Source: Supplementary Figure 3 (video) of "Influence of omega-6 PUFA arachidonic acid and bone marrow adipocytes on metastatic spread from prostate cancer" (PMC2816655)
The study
The authors test how dietary fatty acids and human bone marrow adipocytes affect prostate cancer cells in culture, using invasion assays, time-lapse microscopy and infrared spectroscopy of deuterated arachidonic acid.

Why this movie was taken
Serum-starved PC-3 human prostate cancer cells were added to human bone marrow stroma containing adipocytes loaded with deuterated arachidonic acid (D8-AA), and the co-culture was filmed. It is a single transmitted-light, phase-contrast-type grey view, with no fluorescent marker. The paper describes upper and lower adipocytes in the field, containing lipid vesicles, and PC-3 cells that are rounded when added; stromal cells form the background. Methods give one frame every 20 s, and the text describes about 48 h of co-culture; the file's playback sampling is uncertain, since many frames are repeats. A date and clock are printed at top right but are hard to read. No scale bar is given.

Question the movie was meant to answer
How do the PC-3 cells and the adipocytes behave over time when cultured together, in position, shape, size, number and movement?

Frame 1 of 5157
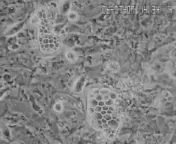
Human bone marrow adipocytes are sitting in a living stromal layer as newly added PC-3 prostate cancer cells begin to settle among them. Both adipocytes still hold their lipid. The lower, larger one is packed with droplets of mixed size pressed against each other, while the upper one has a compact cluster of smaller droplets, with more trailing above it that may belong to a second cell. Many droplets rather than one large one suggests cells still maturing in culture, although dispersal of stored lipid could look similar.

Adipocytes are known to store fatty acids as triglyceride and release them by lipolysis. Here they were preloaded with deuterated arachidonic acid, which tumour cells could take up as fuel, membrane lipid or a prostaglandin precursor. This unlabelled view cannot show that transfer, only the behaviour around it.

Several rounded, bright-edged cells near both adipocytes are probably PC-3 cells that have not yet spread, since a tall, weakly attached cell gives a strong phase halo. A few spindle-shaped cells, including one beside the lower adipocyte, could be PC-3 cells already attaching or stromal cells. The flat, granular stroma fills the rest. The test is whether PC-3 cells spread, migrate toward the adipocytes and alter them.

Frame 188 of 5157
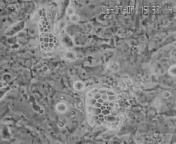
Over about an hour by the printed clock, the cells have been remodelling their attachments, and at least one is probably dividing. Near the upper adipocyte, one round cell becomes a touching pair late in the interval, which fits cytokinesis, though a second cell arriving could look similar. The spindle-shaped cell at the lower adipocyte shortens gradually, then rounds into a bright-edged sphere. It may be entering mitosis, when cells loosen their adhesions and stiffen their actin cortex, or simply detaching. So bright round cells cannot all be read as newly added and unspread, as I first suggested.

Between these, a cell beside the upper adipocyte develops a sharper edge and elongates against it, while the round cell just below flattens slightly, probably spreading.

The lower adipocyte draws in its tapered end, and its droplets shift and deform. Cytoskeletal contraction or tugging by neighbours could cause this. Both adipocytes remain full of droplets, so lipolysis is not evident.

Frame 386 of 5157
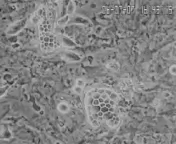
The rounded cell at the lower adipocyte has probably divided, favouring mitosis over simple detachment in my earlier reading. It stays spherical for about an hour, broadens, then ends as two small touching cells, as expected when cytokinesis follows mitotic rounding. The earlier pair near the upper adipocyte fits division too: one partner soon stretches into a long spindle and the other elongates more slowly, like daughters rebuilding adhesions and actin-driven protrusions. These are probably proliferating PC-3 cells, though no marker excludes stroma.

Beside the upper adipocyte, several cells also lengthen and taper, mostly while staying near it. This shows spreading and polarisation, but not yet directed migration or attraction to lipid. One isolated round cell to the side of the lower adipocyte remains unspread, so attachment is uneven.

The lower adipocyte's underside folds into a notch between two droplet-filled lobes, with droplets rearranging around it. Cortical contraction or traction from underlying stroma could do this; no tumour cell is visibly pulling there. Droplets still fill both adipocytes, so substantial lipid loss is not apparent.

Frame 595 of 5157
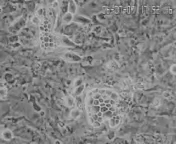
The isolated round cell beside the lower adipocyte divides, so I was wrong to call it simply unspread: it was probably in mitosis. Within about 12 minutes by the printed clock it becomes two touching spheres. Over the next hour these dim, separate slightly and shift about one cell width toward the adipocyte, as expected for daughters regaining adhesion. That drift could reflect chemotaxis to adipocyte factors, but post-mitotic spreading or stromal traction would look similar, and one pair cannot decide it.

The earlier daughter pair, just above, flattens and elongates gradually in parallel, supporting the division reading. Late in the interval, a tapered cell near the upper adipocyte becomes rounder, and one far from both adipocytes becomes a bright sphere; either may be entering mitosis.

The lower adipocyte keeps its notch, and a small dark body, perhaps a cell, appears beneath it. The upper adipocyte's droplet cluster narrows slightly, which could be rearrangement rather than lipolysis.

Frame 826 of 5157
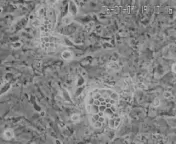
The daughters beside the lower adipocyte are now diverging. The upper one gradually flattens into a long, tapered cell, probably rebuilding adhesions and polarising its actin, while the lower one briefly becomes angular, then returns to a small, bright, rounded shape. Neither advances clearly toward the adipocyte over roughly 80 minutes by the printed clock, so their earlier drift looks more like post-mitotic respreading than sustained chemotaxis.

Between the adipocytes, a spindle-shaped cell stays elongated for most of the interval, then shortens and rounds within about 25 minutes. That speed suits mitotic entry, though detachment remains possible until it divides. The distant bright sphere stays single throughout; delayed mitosis, weak attachment or stress could explain this. The rounder cell near the upper adipocyte has not visibly divided either, which weakens my suggestion of mitosis there.

The lower adipocyte keeps its notch while its droplets shift. The upper adipocyte's droplets look fainter, but a focus change or overlapping cell could cause that, so lipid loss is not established.

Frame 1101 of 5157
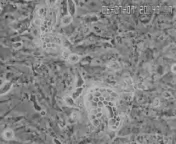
The rounded cell between the adipocytes has very probably divided, favouring mitosis over detachment. It stays spherical for about half an hour by the printed clock, becomes two touching bodies over the next half hour, and then one daughter dims beside the upper adipocyte, as if starting to respread.

Alongside the lower adipocyte, the long, tapered daughter shortens within about 30 minutes while the lower cell of the older pair lengthens toward it. The three cells then form a loose chain. Protrusion and retraction could bring them together; the chain runs beside the adipocyte, so attraction to it is not shown. The small rounded daughter below dims without clearly spreading, and the distant sphere still has not divided.

The lower adipocyte changes most late: its notch deepens, its droplets become arranged in an arch, and one large droplet is squeezed into a crescent. Contraction, or a cell pushing in from beneath, could do this. Lipid is clearly being displaced, but loss is unproven. The upper adipocyte's droplets look smaller and less distinct, though focus could contribute.

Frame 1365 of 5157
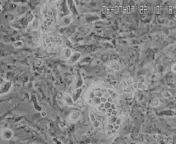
The daughter cells below the upper adipocyte are respreading, which strengthens the division reading. Over about 90 minutes by the printed clock, two touching spheres lose much of their bright halo, then become an oval cell and a more angular one, probably as adhesions and actin protrusions re-form. The small rounded daughter beside the lower adipocyte also broadens, spreading more slowly. The three-cell chain keeps its place, so contact with neighbours or stroma may be holding it there, and no sustained attraction to the adipocyte is visible.

The lower adipocyte redistributes its lipid. Its crescent-shaped droplet disappears early, replaced by rounder profiles, consistent with relaxation or rearrangement. Later, the arm nearer the chain is left with few droplets, while the upper body and opposite arm remain packed. Cytoskeletal contraction or a cell pressing into the notch could displace droplets this way; local lipolysis remains possible but unproven.

The upper adipocyte's upper droplets are distinct again, so their earlier fading was probably focus or overlap. The distant sphere remains undivided.

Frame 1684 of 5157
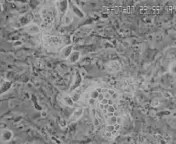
The slow daughter beside the lower adipocyte finally spreads. Within about 20 minutes by the printed clock it loses its rounded form and becomes elongated, with one end toward the adipocyte and the other away. It holds that shape for over an hour, as expected once adhesions and actin protrusions stabilise. Because it extends both ways, this is polarisation rather than clear chemotaxis.

The three-cell chain loosens: its middle cell turns paler and broader by mid-interval, probably flattening, and parts from the tapered upper cell while staying beside its lower neighbour. Between these cells and the adipocyte, a thin, straight strand crosses to the receding arm for about half an hour, then shortens. It may be a process from the chain's lower cell, or a retraction fibre left by the arm, so brief bridging is shown but not who built it.

In the lower adipocyte, droplets consolidate into one curved band and the arm nearer the PC-3 cells becomes thin and indistinct. Contraction or displacement by neighbours fits this; net lipolysis remains unproven. Some upper-adipocyte droplets look smaller, though focus varies, and the round cell on that adipocyte's far side flattens. The distant sphere still has not divided.

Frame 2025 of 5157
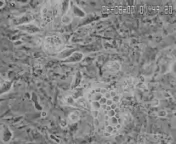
The cancer cells are changing adhesion and polarity individually, with no common movement toward lipid. Over nearly two hours by the printed clock, the daughters below the upper adipocyte gradually stretch into overlapping, tapered cells, as expected from continued spreading. The distant sphere stays round for more than half the interval, then draws out a tapered end without dividing, so weak or delayed attachment now explains it better than mitosis.

The slow daughter beside the lower adipocyte retracts and rounds within about an hour, so its elongation was not as stable as I suggested. Its pale profile and lack of division leave lost adhesion or premitotic rounding possible. Just above it, the thin strand from the chain's lower cell again spans the gap within about half an hour and then keeps its end at the adipocyte's flank. A lasting process that does not pull the cell body along suggests probing or tethering rather than invasion.

The upper adipocyte's lower droplet cluster sits within an outline that rounds from about half an hour in and is sharpest late, probably through contraction or weakened attachment; a cell nearby rounds late too. In the lower adipocyte, two droplets facing the PC-3 cells gradually present larger profiles. Fusion or reorientation could explain this; lipid loss is not evident.

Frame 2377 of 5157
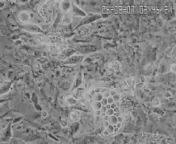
The upper adipocyte's rounding was reversible. Its lower part loses the sharp spherical outline within about 15 minutes by the printed clock and stays low and flattened over the rest of nearly two hours, probably by rebuilding attachments or relaxing cortical tension. Many small droplets persist, so this is a shape change rather than evident lipid loss. The droplet-bearing body above it narrows as elongated cells border it; they may be squeezing it, or it may be contracting.

Beside that body, a tapered cell stays spread for most of the interval, then becomes a bright sphere within about 40 minutes. On the body's other side, a second spindle-shaped cell shortens and rounds at almost the same time. Mitotic entry is likely for both, but unproven without division. The slow daughter beside the lower adipocyte remains round and undivided, which weakens premitotic rounding and favours poor adhesion.

The lower adipocyte's thin arm facing the PC-3 cells progressively retracts, leaving one compact, droplet-packed body. Contraction or lost attachment fits this better than wholesale lipolysis. The strand reaching its flank darkens into a narrow, pointed process late on, so at least one cell still extends to the adipocyte.

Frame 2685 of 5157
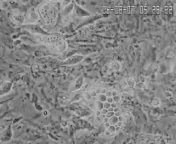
Two cells beside the upper adipocyte divide within about 20 minutes of each other, confirming that both were in mitosis. In the spindle-shaped cell that had rounded, a dark bar crosses the sphere within the first few minutes, as chromosomes aligned at metaphase would look edge-on. By about 12 minutes on the printed clock it has split into two separating bodies. The bright sphere on the other side stays single for about 27 minutes, is two touching bodies by about half an hour, and then both daughters dim, as expected when they start to respread.

Beside the lower adipocyte, the slow daughter loses its pale, round profile within about 35 minutes without dividing, probably by flattening. It and neighbouring cells become a patch of low, irregular cells with tapered edges toward the adipocyte, and the narrow process that reached its flank thickens and shortens into this patch. Contact or adipocyte factors may guide them, but individual boundaries are too unclear to show chemotaxis.

The lower adipocyte later shows more droplets along its side facing these cells, so its retraction was partly reversible; re-extension or pulling by neighbours could explain this. The upper adipocyte's narrowed body broadens again, while its lower part gradually regains a rounded edge. Both keep abundant droplets, favouring fluctuating tension and attachment over major lipid loss.

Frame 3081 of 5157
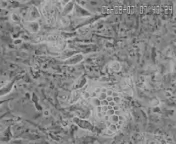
A PC-3-like cell is now extending along the lower adipocyte's underside, giving clearer evidence of close association than the earlier patch of overlapping cells. Within about an hour by the printed clock, one cell in that patch acquires a distinct elongated body, and its far tip then reaches the adipocyte's lower end and stays there. Polarised actin protrusion guided by contact could explain this, though attraction to released lipid is unproven. Its neighbours do not advance together: the upper one shifts only slightly inward.

At the upper adipocyte, a long tapered cell withdraws from between the two droplet-bearing bodies within about 45 minutes and stays compact and angular, probably after losing adhesion at its tip. The recent daughters nearby spread into angular shapes.

The upper adipocyte's lower droplets become confined mostly to a narrow band, while its upper droplets grow indistinct late. Displacement or focus could cause both; lipolysis is possible. The lower adipocyte remains packed, arguing against wholesale lipid loss there.

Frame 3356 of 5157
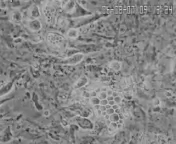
The upper adipocyte still holds its lipid: the droplets in its lower part were hidden, not consumed. Over about 90 minutes by the printed clock, their narrow band fades until the rounded body looks almost empty. Droplets then reappear at one side and form a clear cluster within the last half hour. The cell probably rolled or contracted, carrying them through focus, so the earlier confinement to a band no longer supports lipolysis. Its upper droplets also become distinct again.

Where a tapered cell met this adipocyte's edge, a small bright sphere appears within about 10 minutes late on, and stays single. Probably that cell rounded up, either entering mitosis or losing adhesion.

The PC-3-like cell under the lower adipocyte shortens into a compact oval late in the interval, its far tip no longer distinct at the adipocyte. The contact I described as persisting was therefore probably transient probing rather than committed invasion. The adipocyte itself stays packed, its droplets only shifting slightly. Near the upper adipocyte, the recent daughters become rounder again.

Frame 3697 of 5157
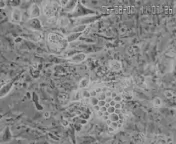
The small bright sphere at the upper adipocyte's edge has very probably divided, supporting mitosis over simple loss of adhesion. By the printed clock it stays single for about 20 minutes, then forms two touching bodies. Over the next hour these lose their halo and become two tapered cells lying side by side, probably as adhesions and actin protrusions re-form. The lower daughter's tip ends at the adipocyte. Since the mother was already beside it, this contact shows respreading into available space, not necessarily attraction.

The upper adipocyte keeps its droplets clustered at one side of an increasingly rounded outline, which fits cortical tension or weak attachment rather than lipid loss.

Below the lower adipocyte, the compact PC-3-like oval shrinks and loses its outline within about 75 minutes, leaving irregular dark pieces. It may have flattened beneath neighbours or fragmented; without clear blebbing, death is unproven. A tapered cell above this adipocyte shortens late against its edge, while the adipocyte itself stays packed.

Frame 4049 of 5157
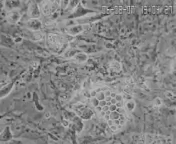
A new rounded cell appears at the lower adipocyte's far side, where only granular stroma was visible before. It emerges within about 20 minutes by the printed clock, then stays single and close to the lipid-filled body. Probably a flat cell there rounded up, perhaps entering mitosis; a PC-3 cell arriving from above or beneath is possible, so this is not evidence of attraction.

On the opposite side, the cell touching the adipocyte's upper edge first rounds, then gradually loses its halo and outline over more than an hour, probably flattening along or under it. Below, the irregular dark pieces gather late into two outlined bodies, which favours overlapping living cells over the fragmentation I considered.

The upper adipocyte's rounded part flattens again, its droplets growing fainter but still present, as expected from recurrent tension changes. Beside it, one recent daughter becomes oval and the other's contact with the adipocyte is lost from view. The lower adipocyte stays packed, so wholesale lipid loss remains unseen.

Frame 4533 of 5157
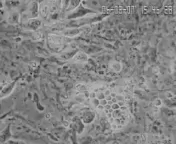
The cells around the lower adipocyte keep changing their attachment, with no clear further advance. At its far side, the rounded cell shrinks and darkens within about half an hour by the printed clock, then is lost as a sphere over the next hour, leaving narrow dark streaks. It probably flattened or slid beneath the adipocyte; no division is visible, which weakens premitotic rounding. Opposite, the two bodies beneath the adipocyte become smoother and rounder and persist, supporting intact cells rather than fragments.

The upper adipocyte's lower part draws toward one side, becoming wedge-shaped over about two hours, then partly recoils, probably through changing tension or pulling by neighbours. Its droplets dwindle to a few dark points and are barely visible at the end. Earlier fading reversed, so focus remains a strong alternative to lipolysis.

In the lower adipocyte, several droplets near the lower end gradually give way to smaller, crowded profiles. Rearrangement, defocus or local lipolysis could explain this, though most of the body remains packed. The oval daughter between the adipocytes becomes angular, probably respreading in place.

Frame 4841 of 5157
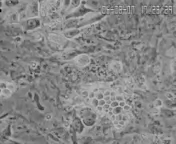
The co-culture is still proliferating, and the clearest event is far from both adipocytes. By the printed clock, a tapered cell there stays spread for nearly an hour, then rounds within roughly 15 minutes, drawing in its long process. It stays single for about 20 minutes; two dark masses then appear inside it, and minutes later it is two touching bodies. That sequence suits chromosome separation and cytokinesis. A neighbour already lay against its outer side before it rounded, so the final cluster of three is best read as two daughters plus that neighbour, an ordinary two-way division.

The angular cell between the adipocytes swells into a rounder body, then draws out a tail without dividing. That corrects my view that it was simply respreading; it probably has fluctuating tension and a persistent rear attachment.

The lower adipocyte's lower droplets become distinct again, favouring rearrangement or defocus over local lipolysis. The larger of the two bodies beside it broadens along its edge, perhaps by spreading. The upper adipocyte's lower part shows only transient specks, so its lipid status remains unresolved.

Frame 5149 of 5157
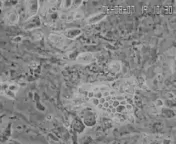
PC-3-like cells are still dividing at the end of the film. Above the upper adipocyte's pale body, a tapered cell stays spread for about an hour by the printed clock, then rounds into a bright-edged sphere within roughly 10 minutes. It stays single for about 25 minutes, elongates, and is two bodies within the next few minutes, fitting cytokinesis. The row of three small bodies in the last frame includes a dim neighbour that already lay beside the sphere before it split, so no multipolar division is needed.

The distant cluster loses its smooth, rounded profiles and gains angular edges and a taper, as expected of two daughters respreading beside their neighbour.

Between the adipocytes, the tailed cell flattens, rounds and loses its tail, then elongates without dividing, so fluctuating adhesion and cortical tension still fit.

The lower adipocyte's lower droplets become indistinct late, while most of its body remains packed. The two cells beside it stay put, showing association without further invasion. The upper adipocyte shows no clear droplet recovery, but neither change establishes lipolysis or fatty acid transfer.

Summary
Bone marrow adipocytes and stroma form a living, contractile surface on which PC-3-like cells attach, divide and respread. The printed clock runs from about 14:34 to 19:10 the next day, roughly 29 h rather than 48 h. In the first 2.5 h, three cells that had rounded beside the adipocytes became touching pairs. Further probable divisions followed near the upper adipocyte at about 5, 13.4, 13.7, 19 and 28.5 h, and one far from both adipocytes at about 27 h. All fit ordinary two-way division. Between divisions, cells repeatedly spread, polarised and retracted, probably through changing adhesion and actomyosin tension, and mostly stayed local.

The adipocytes also changed. The lower one notched (by 2 h), lost its arm facing the cancer cells (by 13 h) and ended shorter and wider, but full of droplets. The upper one rounded and flattened repeatedly; its initially crisp droplets were indistinct by 25–29 h. A thin strand from the PC-3-like cells reached the lower adipocyte's flank between about 8 and 13 h, briefly retreating once. One cell's tip reached its lower end at about 17 h, then withdrew. Two round bodies lay beside it at the end.

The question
Partly. PC-3-like cells increased locally through about nine probable divisions (frames 188–595, 1101, 2685, 3697, 4841–5149), alternated between round and tapered shapes, and moved short distances without a common direction. Some contacted adipocytes, either for hours by a thin strand (2025, 2377) or briefly by a cell tip (3081, then 3356), but attraction and invasion are not shown. The lower adipocyte was reshaped but stayed lipid-filled (1, 2377, 5149). The upper one shows much less visible lipid at the end than at the start (1, 5149). The lower adipocyte and stroma stayed sharp, so field-wide defocus does not explain this, but its own height could, and earlier fading reversed (3356). Without markers, cell identity and fatty acid transfer remain unproven, and without a cancer-free control no adipocyte change can be attributed to PC-3 cells.

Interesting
1. About eight of nine probable divisions occurred near an adipocyte, two of them some 20 minutes apart at one adipocyte (2685). Adipocyte factors could favour proliferation: in other work, medium from mouse marrow adipocytes increased PC3 proliferation [PMC3875773]. But most PC-3-like cells in view already sat there, so confidence is low. Count divisions of labelled PC-3 cells against distance from adipocytes, in many fields and on adipocyte-free stroma.

2. The two adipocytes diverged: droplets became indistinct in the upper, where elongated cells were most crowded, but persisted in the lower. Local contact might promote lipolysis, or the cells may differ in maturity or height. Marrow adipocytes cultured with tumour cells across a membrane lost lipid in other work [PMC3875773], so contact may not be needed. Confidence in a metabolic difference is low. Image a neutral-lipid dye in three dimensions, measure glycerol release, and compare lipase inhibition with cancer-free cultures.

3. The two bodies beside the lower adipocyte became large, round and dark with granular contents, without visibly dividing (4533–5149). They could be PC-3 cells taking up lipid, stressed cells, or stromal or adipocyte-lineage cells. I am fairly sure they persist, but not of their identity. Label PC-3 cells, trace labelled fatty acid, and add a viability dye.

